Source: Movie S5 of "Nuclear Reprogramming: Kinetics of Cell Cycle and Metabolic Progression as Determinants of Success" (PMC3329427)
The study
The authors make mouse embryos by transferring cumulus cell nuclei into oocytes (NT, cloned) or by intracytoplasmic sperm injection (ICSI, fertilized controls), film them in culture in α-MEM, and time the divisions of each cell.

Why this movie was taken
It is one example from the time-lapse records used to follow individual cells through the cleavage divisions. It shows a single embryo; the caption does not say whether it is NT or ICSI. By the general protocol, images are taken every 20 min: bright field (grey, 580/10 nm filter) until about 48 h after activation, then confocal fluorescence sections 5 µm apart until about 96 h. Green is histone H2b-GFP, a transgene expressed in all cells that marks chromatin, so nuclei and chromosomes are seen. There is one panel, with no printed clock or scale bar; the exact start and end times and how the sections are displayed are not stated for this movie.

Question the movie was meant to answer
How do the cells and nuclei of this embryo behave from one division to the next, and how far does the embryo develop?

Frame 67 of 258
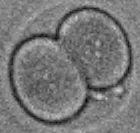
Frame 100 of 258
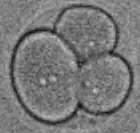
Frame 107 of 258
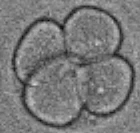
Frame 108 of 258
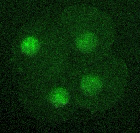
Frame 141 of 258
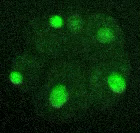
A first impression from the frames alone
The lagging lineage catches up by shortening its next cycle. Seen: the second-cycle divisions are about 6.7 h apart (frames 87 and 107), but the unfused cells of the two lineages divide only about 1.3 h apart in the third round (about 137 and 141). The early cell's cycle lasts about 17 h and the late cell's about 11.7 h, so the second and third cycles together take nearly the same total time in both. Inference: third-round mitosis may be timed from something other than the previous division, such as a shared embryo-wide clock, neighbour signalling, or growth and transcription that continued during the delayed second cycle. With one unfused cell per lineage this could be chance.

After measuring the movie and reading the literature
Late cell line catches up next division
In this mouse embryo one two-cell blastomere divided 6.7 hours after the other, yet its unfused daughter had a shorter next cycle and divided only 1.3 hours behind, which fits the inverse link between second and third cycle lengths that the paper already reports for cloned embryos.

Two limits come first. The cause cannot be tested from these movies, and a look at the other embryos gave a mixed answer.

A mouse embryo's two first cells usually divide within an hour or two of each other. In this embryo one divides at 39:08 after activation and the other at 45:48. The first reader saw that a round later the lag had nearly vanished, and the pixels bear that out. The unfused early daughter separates its chromosomes at frame 137, the unfused late daughter at 141. I rebuilt the clock from stamps in Movies S2/S3 and from Fig 1B, whose lower row appears to be this embryo. Allowing for the 43-minute switch to fluorescence, the lag falls from 400 to 80 minutes. Third cycles last 17.05 h in the early cell and 11.72 h in the late one. This is one cell per lineage in one embryo. The nuclei are tracked without a break, and the pair that fuses is the other one.

Does it repeat? In the two other embryos with gaps of 4 h or more, yes. In cloned embryo S3 top-left the late daughter takes 10.05 h, the early ones 14.05 and 16.4 h. In S4 the late cell takes 14.3 h against 21.7 h or more, though it had failed cytokinesis. In two cloned embryos with gaps of 1 to 2 h, no. In S3 bottom-right the late daughters take longer than the early ones and the lag widens; in middle-left it persists or widens. Catch-up is thus not a rule, and my 4 h dividing line was drawn after seeing the data. No fertilised embryo I could score in S2 had a large gap.

The check the reader proposed is already in the paper. Fig S3 plots cycle three against cycle two for each cell: negative in clones, positive in fertilised embryos that reach blastocyst. The authors conclude that clones benefit from a longer two-cell stage. The simplest account here is the same. It assumes this embryo is a clone, which the caption does not say; its three-cell stage is longer than that of any fertilised embryo plotted.

A strict clock shared by the whole embryo is contradicted by early cells that divide after the late line and by lags that widen. Neighbour signalling and a phase-dependent effect of starting fluorescence are untested. What remains new is only the comparison of two lineages within one embryo, which the pooled plot does not make. It would need the authors' per-cell table to settle.

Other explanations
1. Chance variation (about 20%). NT third cycles vary widely (five-to-seven-cell stage median 4.3 h), one cell per lineage here, and 2 of 2 small-gap embryos do not catch up. Against: 3 of 3 large-gap embryos and the pooled data agree in direction. The split at 4 h was chosen after seeing the data.
2. Embryo-wide clock or neighbour signalling (about 7%). For: convergence to 80 min; the paper calls cleavage non-cell-autonomous. Against: the paper's test concerns sisters, not cousins; lags widen in S3 bottom-right; an early daughter divides 2.3 h after the late line in S3 top-left and later still in S4. A strict common clock is contradicted; signalling is untested.
3. Phase-dependent delay from the start of fluorescence imaging (about 5%). The early cell is about 7 h into its cycle, the late cell at its start. S3 top-left and S4 share this confound. Untested.
4. Fusion synchronised the lineages (about 2% for the unfused pair). The fused cell holds one nucleus of each lineage and divides between the two unfused cells, which were not part of it; a hidden bridge cannot be excluded.
5. Timing or tracking artefact (about 1%). The 43 min switch lengthens both third cycles equally; nuclei are tracked continuously.

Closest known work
PMC3329427 (source, opened) is the nearest: the same negative relation between cycles 2 and 3 in NT embryos. It pools cells across embryos; what is left is only the comparison of the two lineages inside one embryo.
PMC9174281 (opened, passages): mouse IVF live imaging; asynchrony in cycle 2 versus 3 not significantly correlated (P = 0.20). Fertilised embryos, whole-embryo spread, not lineage catch-up.
PMC5081708 (opened, passages): human blastomere genealogies and cycle lengths; passages read do not describe compensation.
PMC3515590 (abstract opening only): laser fusion of blastomeres in four-cell mouse embryos.
PMC10978805 (abstract opening only): review of cleavage timing.

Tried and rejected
Clock artefact at the imaging switch: rejected, it adds 23 min to both third cycles. Lineage swap: rejected by tracking. Catch-up as a general rule: rejected by S3 bottom-right and middle-left. Nuclear size as a clue: late nuclei already match early ones in thresholded area at frame 108 (about 270-290 px) and all four grow in parallel; uninformative without an S-phase marker. Not scored: S3 middle-right (gap about 0.7 h, sisters ambiguous), top-right and bottom-left (abnormal). S2 ICSI: left embryo second cleavages 1.0 h apart, third about frames 100-103; top-left gap about 1 h or less; middle no visible gap; bottom-left cut off by the frame edge; none tests catch-up.

